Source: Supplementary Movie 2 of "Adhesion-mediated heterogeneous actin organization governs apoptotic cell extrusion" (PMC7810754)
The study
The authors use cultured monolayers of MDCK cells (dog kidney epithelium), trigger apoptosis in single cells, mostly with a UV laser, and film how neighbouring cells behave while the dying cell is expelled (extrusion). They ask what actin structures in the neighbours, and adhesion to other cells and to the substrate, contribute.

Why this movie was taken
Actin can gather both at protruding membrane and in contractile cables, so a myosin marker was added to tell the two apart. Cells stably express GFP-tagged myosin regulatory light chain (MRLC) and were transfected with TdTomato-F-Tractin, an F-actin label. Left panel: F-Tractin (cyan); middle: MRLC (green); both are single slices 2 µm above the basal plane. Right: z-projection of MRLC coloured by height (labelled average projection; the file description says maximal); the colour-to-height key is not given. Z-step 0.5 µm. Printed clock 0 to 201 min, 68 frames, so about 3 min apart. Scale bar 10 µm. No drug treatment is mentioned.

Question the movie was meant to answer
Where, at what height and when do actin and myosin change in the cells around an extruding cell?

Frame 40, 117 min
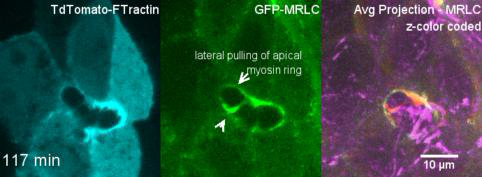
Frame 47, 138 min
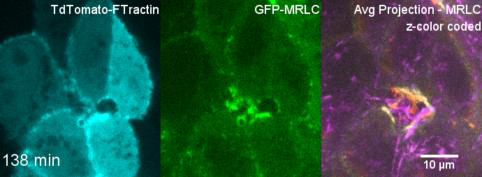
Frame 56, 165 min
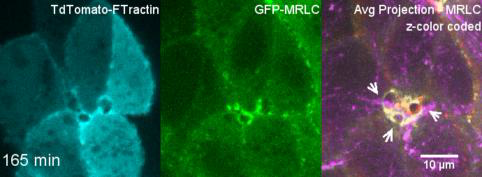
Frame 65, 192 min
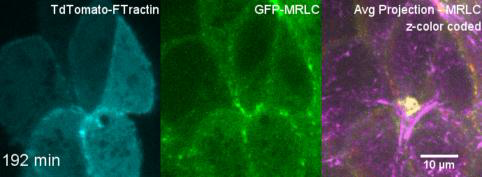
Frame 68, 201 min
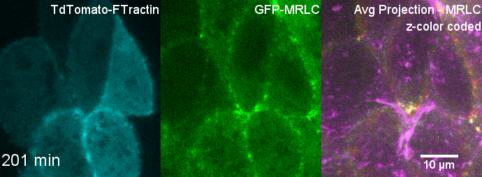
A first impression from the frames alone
Small F-actin-coated compartments form beside the closing site and lose their coats but persist. Seen: small F-actin rings appear at the edge of the lower-left neighbour from about 135 to 147 min. Two coated round compartments are inside it by 150 min. Coats are largely gone by 153 min while compartments remain. A further ring with a thick F-actin coat and its own MRLC ring sits at the border of the two lower neighbours at 159 to 165 min. Established: actin coats are shed soon after phagosomes or macropinosomes close, and epithelial cells can take up apoptotic fragments. Inference: neighbours may extrude the cell body while engulfing pieces of it, so the two clearance routes run together. The contents are invisible, so fluid uptake or trapped membrane folds fit as well.

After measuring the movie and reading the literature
Neighbour holds a briefly coated pocket during extrusion
In one movie of a dying cell being squeezed out of a sheet, one round pocket in a neighbouring cell wore a coat of actin and myosin for a few minutes and then stayed behind without it; it may hold a swallowed piece of the dying cell, but nothing in the movie shows what is inside.

The tests that would decide what these compartments are cannot be run here: no label marks the dying cell, no marker fills the fluid, and only one slice is shown. What follows separates what is seen from what is inferred.

As the cell is squeezed out, its outline in the 2 um slice does not shrink as one disc. From about 78 min, lobes separate and lie between or beside the neighbours. Compartments appear late in this process.

One of three is clear. In the lower-left neighbour a notch at the cell edge (Q) becomes a ring about 3.5 um wide at 150 min. Its F-actin coat is 216 grey levels against 84 inside and 129 outside, and myosin light chain forms a matching ring (163 against 81 and 116). One frame later both rings are gone, while the dark core stays until about 174-177 min. The second (P) has an actin ring at 147-150 min, weaker myosin and the same loss, but is followed only to 159 min. The third, on the border between the lower neighbours, narrows and ends as an actin patch. It is a closing contractile ring, which fits the authors' account of a partitioned purse-string, and does not support the coat-shedding claim.

Distant texture, sharpness and brightness do not jump, so a global focus shift is unlikely. Three things speak against a firm reading. P and Q lose their coats in the same interval. Ordinary dark spots in the same cell are as dark as Q. The tracked control comparison failed.

I put engulfment of a dying-cell lobe at 40%, an open finger ringed by the partitioned purse-string at 33%, fluid or trapped membrane at 20%, and an optical or organelle confusion at 7%. Cause and mechanism of coat loss are untested.

None of four other movies shows a coat lost while a compartment persists; two show transient actin rings bulging into a neighbour, arrowed by the authors.

The paper reports the multi-ring structure and does not mention uptake in the text searched. Figs 1-3 were viewed. Supplementary Fig. 6, which shows this experiment, was not supplied. Uptake itself is known: MDCK cells engulf apoptotic bodies, some in F-actin-ringed vacuoles (PMC5158079). What may be left as new is a live view, in one compartment, of a short-lived coat containing myosin during extrusion. A dying-cell label, dextran and the original z-stack would decide it.

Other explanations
1. Fingers of the dying cell or cleft, still open above the slice and ringed by the partitioning purse-string, about 33%. For: the authors describe the ring splitting into rings at several heights; three rings are arrowed in the projection at 162-165 min; Movie 1 has a ring that collapses in place. R fits this best. Against for Q: it stays in the cell, bare of myosin in the slice, after the ring is gone.

2. Macropinosome, or fluid trapped as lateral membranes zip together, about 20%. For: dark content and very protrusive membranes. Against: position and timing follow the dying-cell lobes, which is weak.

3. Local movement in z, or an ordinary vacuole passing a cortical ring, about 7%. For: P and Q change together, and similar dark spots exist. Against: distant texture is stable and the channels agree for Q.

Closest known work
Nearest, PMC5158079 (opened): same cell type. Lifeact-GFP MDCK monolayers internalise Annexin V-labelled apoptotic bodies and cells, and "some efferosomes were surrounded by F-actin". Differs: uptake of already extruded or added dead cells, fixed samples, labelled contents, and no myosin or timing of coat loss in the passages read. What is left as new: a live view, in one compartment, of an actin and myosin coat lost within one 3-min interval during the extrusion itself, if it is uptake at all.

PMC6400930 (opened): zebrafish basal epidermal cells engulf apoptotic bodies shed by a dying neighbour. Differs: living animal, the dying basal cells do not extrude apically, no actomyosin coat timed in the passages read.

Openings only, not opened: PMC7744523 (loss of F-actin around phagosomes is needed for lysosome fusion), PMC4359923 (actomyosin coats on fused secretory vesicles, so a coated compartment need not be a phagosome), PMC13522565 (epithelial engulfment in zebrafish).

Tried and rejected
Automatic tracking with a ring ratio against ordinary spots jumped off Q and P to neighbouring dark structures; its Q, P and control numbers are not used, so no valid control distribution exists. Positions in a check were seeded by hand. Automatic area of Q gives no detection at f59-61 although the spot is visible at f59, so it is not used for persistence; it sets the later limit only by eye and by the a check profiles. A global focus jump or brightness change at f51 was rejected. R as a third coat-shedding compartment was rejected: it collapses. The projection did not settle the depth of P and Q.

